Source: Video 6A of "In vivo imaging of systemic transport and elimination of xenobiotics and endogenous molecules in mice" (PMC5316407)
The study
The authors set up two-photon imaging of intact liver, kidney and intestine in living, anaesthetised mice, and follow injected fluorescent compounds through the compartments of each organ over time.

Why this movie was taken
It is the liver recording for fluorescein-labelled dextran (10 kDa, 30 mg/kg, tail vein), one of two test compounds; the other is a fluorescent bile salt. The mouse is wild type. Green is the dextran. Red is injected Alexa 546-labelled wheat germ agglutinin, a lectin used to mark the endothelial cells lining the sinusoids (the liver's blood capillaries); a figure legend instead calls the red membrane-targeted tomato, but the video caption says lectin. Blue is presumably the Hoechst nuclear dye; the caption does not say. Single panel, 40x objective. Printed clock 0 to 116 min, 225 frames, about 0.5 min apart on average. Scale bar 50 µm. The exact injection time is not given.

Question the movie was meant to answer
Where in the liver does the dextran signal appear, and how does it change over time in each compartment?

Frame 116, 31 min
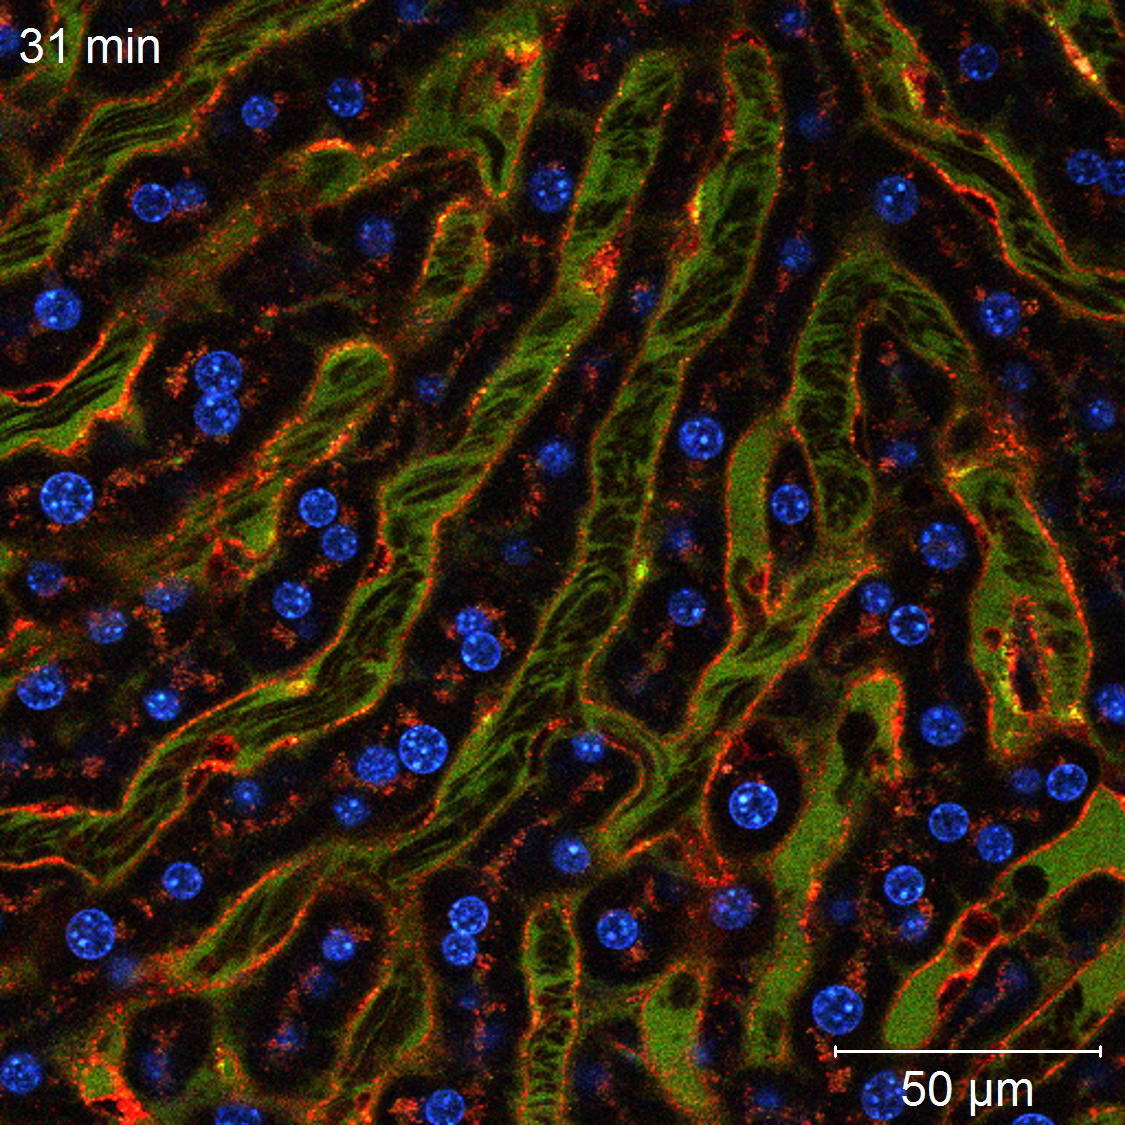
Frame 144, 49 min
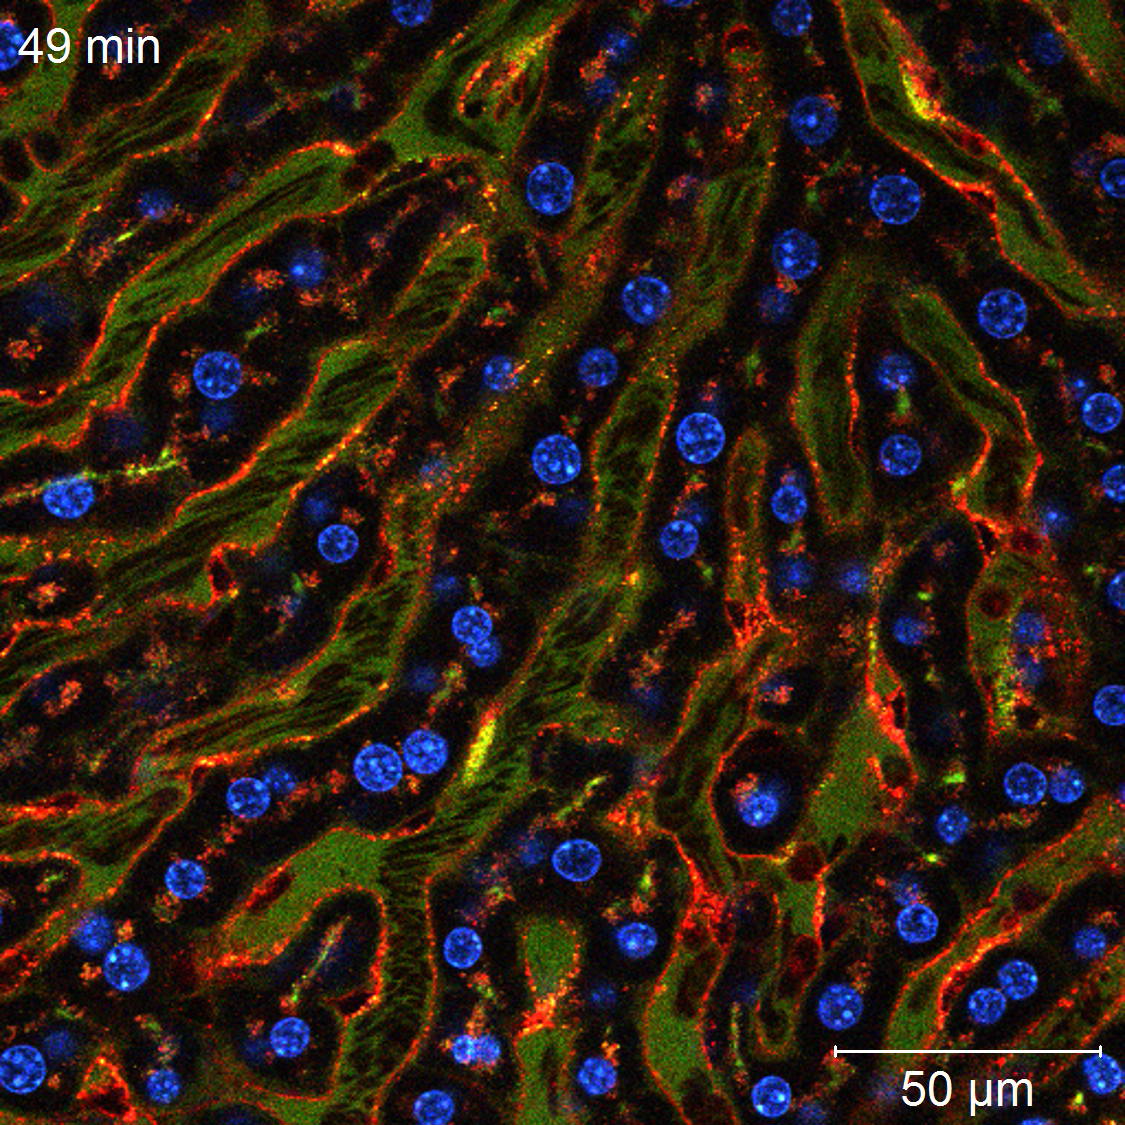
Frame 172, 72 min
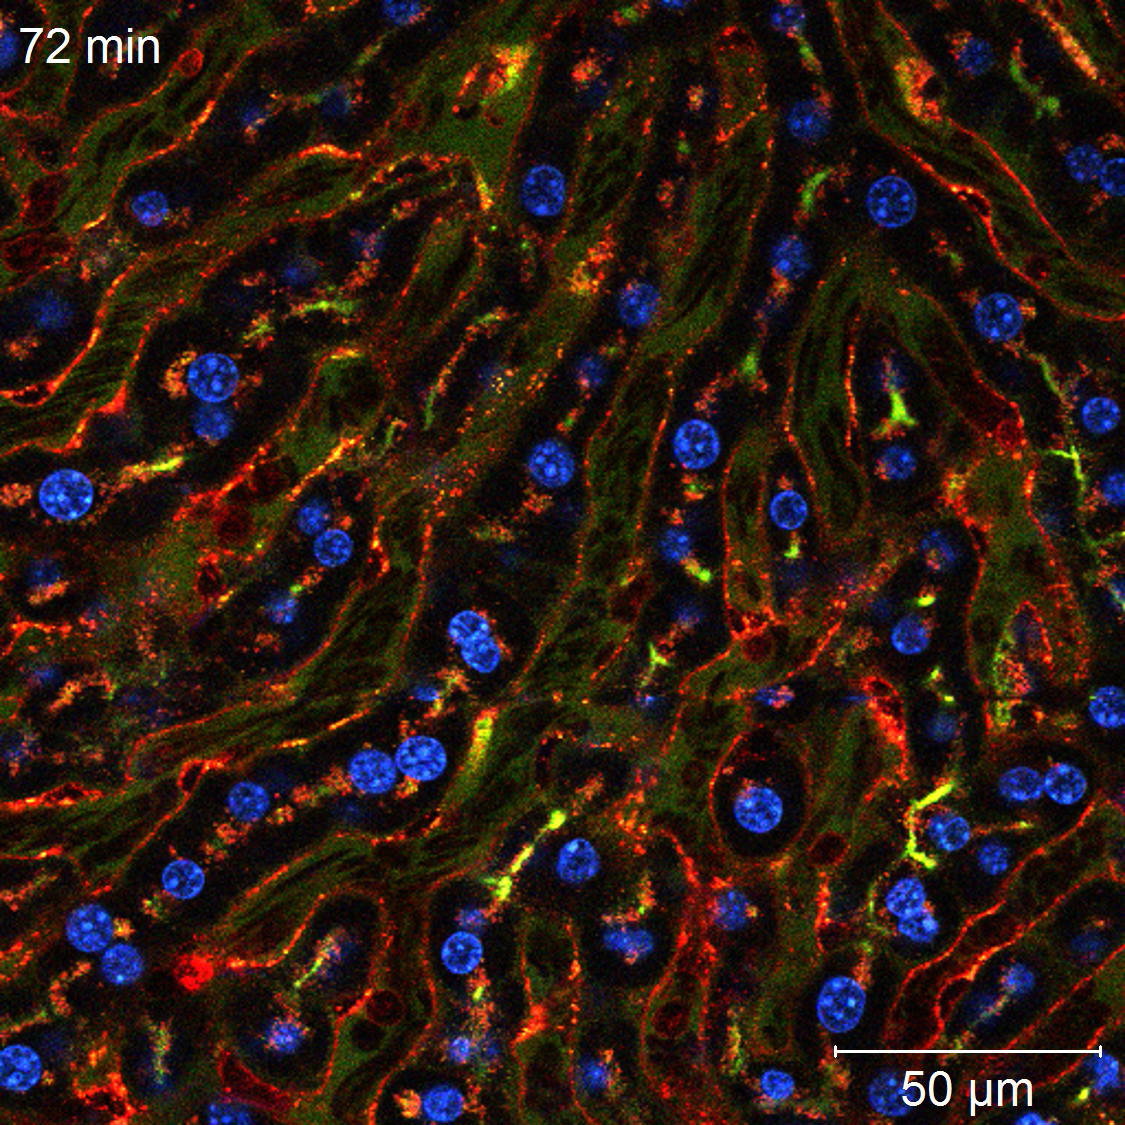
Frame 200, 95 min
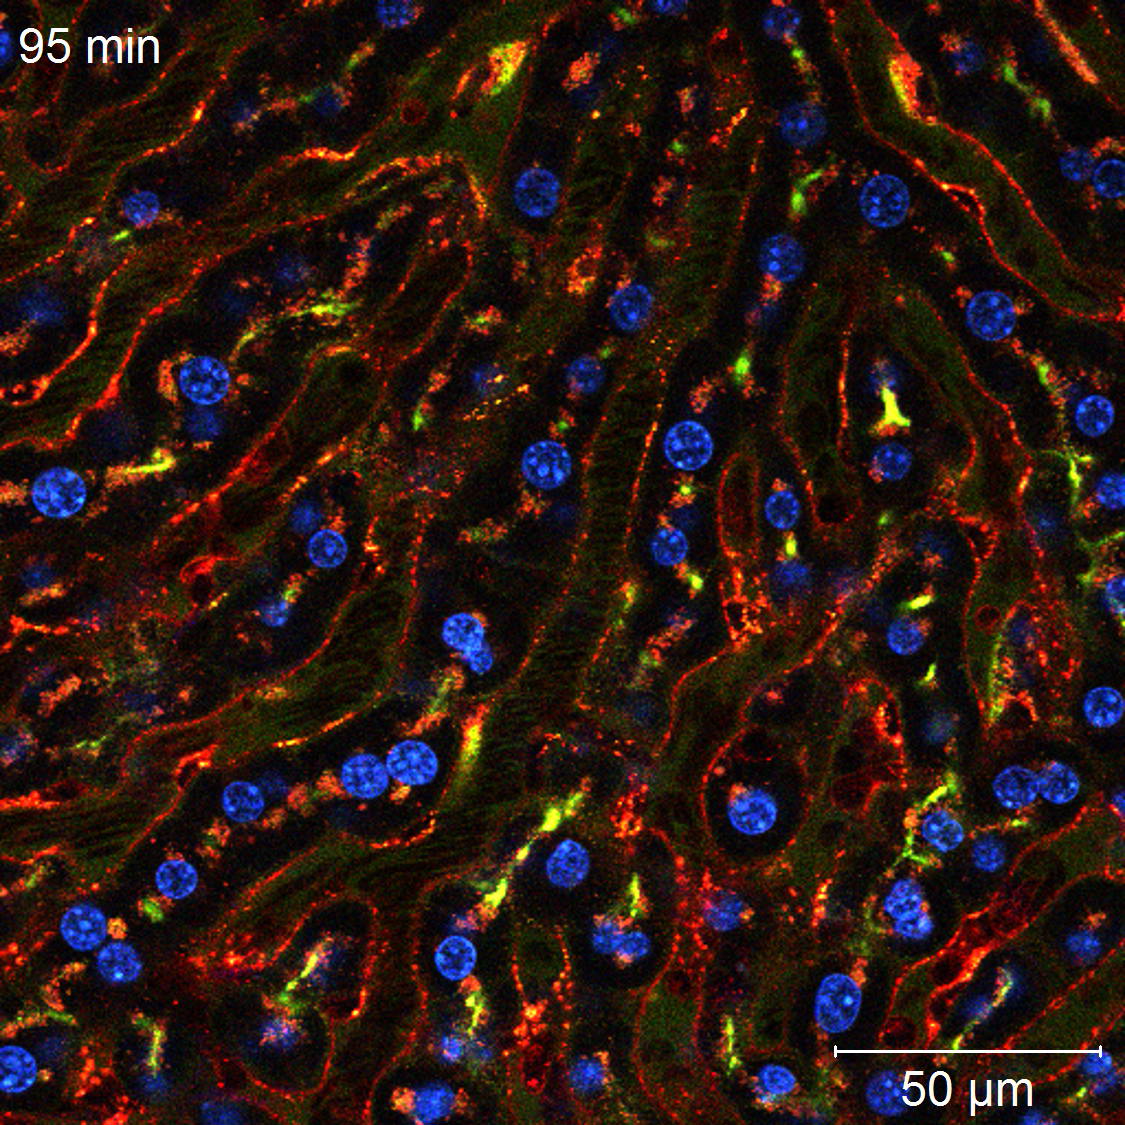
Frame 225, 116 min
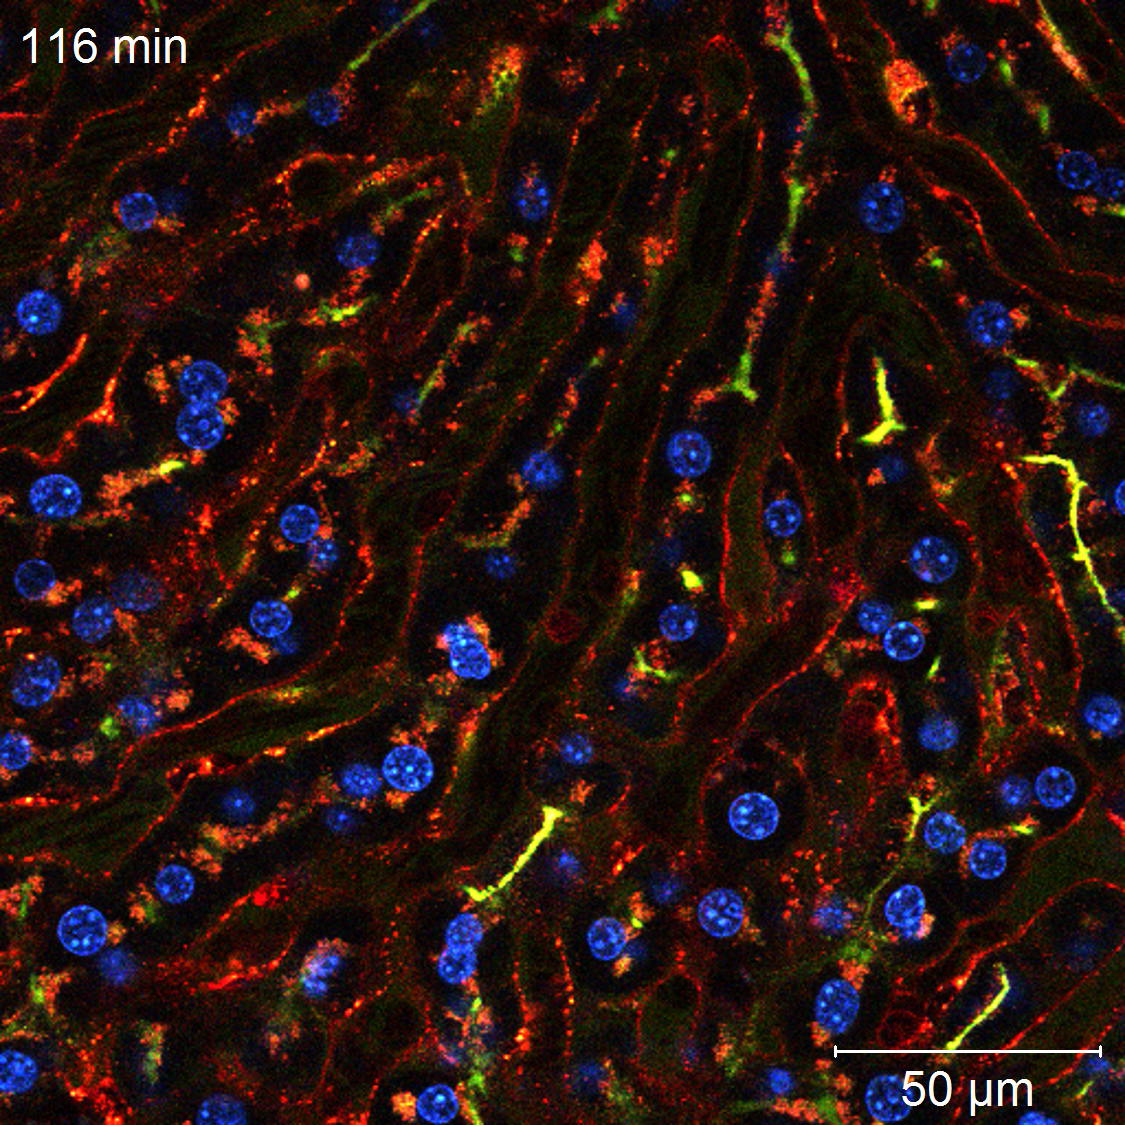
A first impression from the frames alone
Canaliculi and neighbouring granules hold different dextran-to-lectin mixtures. The granules carry both lectin-channel and dextran signal, while the strands beside them start dextran-dominated with little lectin-channel signal. If vesicles simply discharged their contents, the lumen should resemble the granules. The difference suggests sorting between bile-bound and retained cargo, or that the canalicular signal is small fluorescein-bearing product freed from dextran and exported while lectin stays in lysosomes. Lysosomal autofluorescence in the lectin channel could also create the difference. This bears on the unresolved route to bile.

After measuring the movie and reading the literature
Bile channel and granule colours: mostly optical confounds
In one living mouse liver the bile channels look greener than the granules beside them, but the granules already glowed on their own and the green dye spills into the red detector, so the colour difference does not show that dextran was sorted from lectin.

The decisive controls, a liver with lectin only, one with dextran only, and bile chemistry, are not among these movies. What follows rests on one mouse and one field.

The first reader saw that bile canaliculi and neighbouring granules differ in colour and asked whether hepatocytes send dextran to bile while keeping lectin. The difference is real: red/green near 0.8 in strands and 2.5-3 in granules, in all 13 late frames sampled. What it says about cargo is much weaker.

In the bile, red need not mean lectin. Fluorescein in blood produces red at about 0.48 of its green, as expected for a 565-610 nm detector beside a 500-550 nm one. When seven tracked canaliculi first fill, five sit on or below the plasma line; two lie 20-39 counts above it, at places already red while green was still low. The later yellowing comes with green clipping (254, red 245). This is not the whole story. About half of unclipped green components exceed the line by 15 counts or more, red rises on the flanks of three of four strands, and the line's offset may itself contain blood lectin. A little lectin in bile, or overlapping granules, remains possible.

In the granules, red was there before dextran. At equal red they are about four times greener and twice as blue as lectin-stained wall. A three-spectrum fit assigns 0.96-1.00 of that early red to an endogenous-like component, and 0.53-0.94 later. Similar orange granules occur in one reporter liver without lectin or dextran; in a second, red-only movie the bright granule area grows from 5% to 8% in 14 minutes, although high-pass signal there is flat. Tomato in those mice makes them imperfect controls.

Two facts favour some true cargo. Granules gain green per red after dextran, 0.17 to about 0.32. Wall red falls as plate red rises, and at the last time point the fit gives lectin 0.25-0.39 of granule red. The ninefold rise in granule red is larger than the control shows. Partial lectin transfer is therefore likely enough to keep open.

The source paper shows dextran reaching canaliculi and calls it vesicular; no lectin comparison or unmixing was found in what was read. Lysosomal release into bile is known for copper. Colour cannot distinguish intact dextran from a small fluorescein product. I put 65% on a mainly spectral cause; granule identity and laser-driven brightening are untested, and sorting is not shown.

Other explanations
1. Lectin kept in granules and dextran released (sorting), as main cause: about 20%. For: wall red falls while plate red rises; late lectin share above zero at frame 220. Against: granules are AF-like before dextran; lectin share is 0 at frame 138 (interval to 0.09). Untested: lumen lectin cannot be measured well under fluorescein spill.
2. Small fluorescein product freed and exported: about 5% as the source of the colour difference. Bile chemistry is absent; colour cannot separate it from intact dextran, so as a route to bile it remains open.
3. Late lectin entry into bile: about 7%. For: excess red in clipped strands, 3 of 4 flanks rising, some unclipped excess. Against: pooled red at G 120-150 flat; clipping and granule overlap also explain excess.
4. Focus or drift only: under 3%; the difference is present in all 13 frames sampled.

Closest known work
Nearest opened: PMC5316407 (the source): same movie; vesicular dextran transport claimed and bile rise plotted. Left as new is only the technical check that granules are non-lectin-coloured before dextran and that fluorescein spills into red.
PMC4070386 (opened, passages): copper-loaded lysosomes release into bile; same route idea, different cargo, no lectin/dextran comparison.
PMC4974572 (opened, passages): nanotubes reach bile; discusses a path bypassing hepatocytes; different cargo.
PMC5341010 (opened, passages): highlight of the source; no such comparison in passages read.
PMC11999924 and PMC10740933 (search abstracts only): liver lipofuscin autofluorescence; lipofuscin granules in retina. The confound is a known kind.
Pupyshev and Maiborodina 2002, cited by the source for biliary dextran, was not read.

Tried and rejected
Colour-threshold masks alone: classes partly defined by colour, so matched-intensity bins and tracked areas were added. Late core R/G: green clips. Elongated components: mixed with granules, and about half do not fit pure spill-over. MOESM1 high-pass signal was flat (9.4 to 9.0), so brightening there rests on bright area and upper percentiles only. CLF movie as spill-over calibration: TMRE fills red and gain differs.

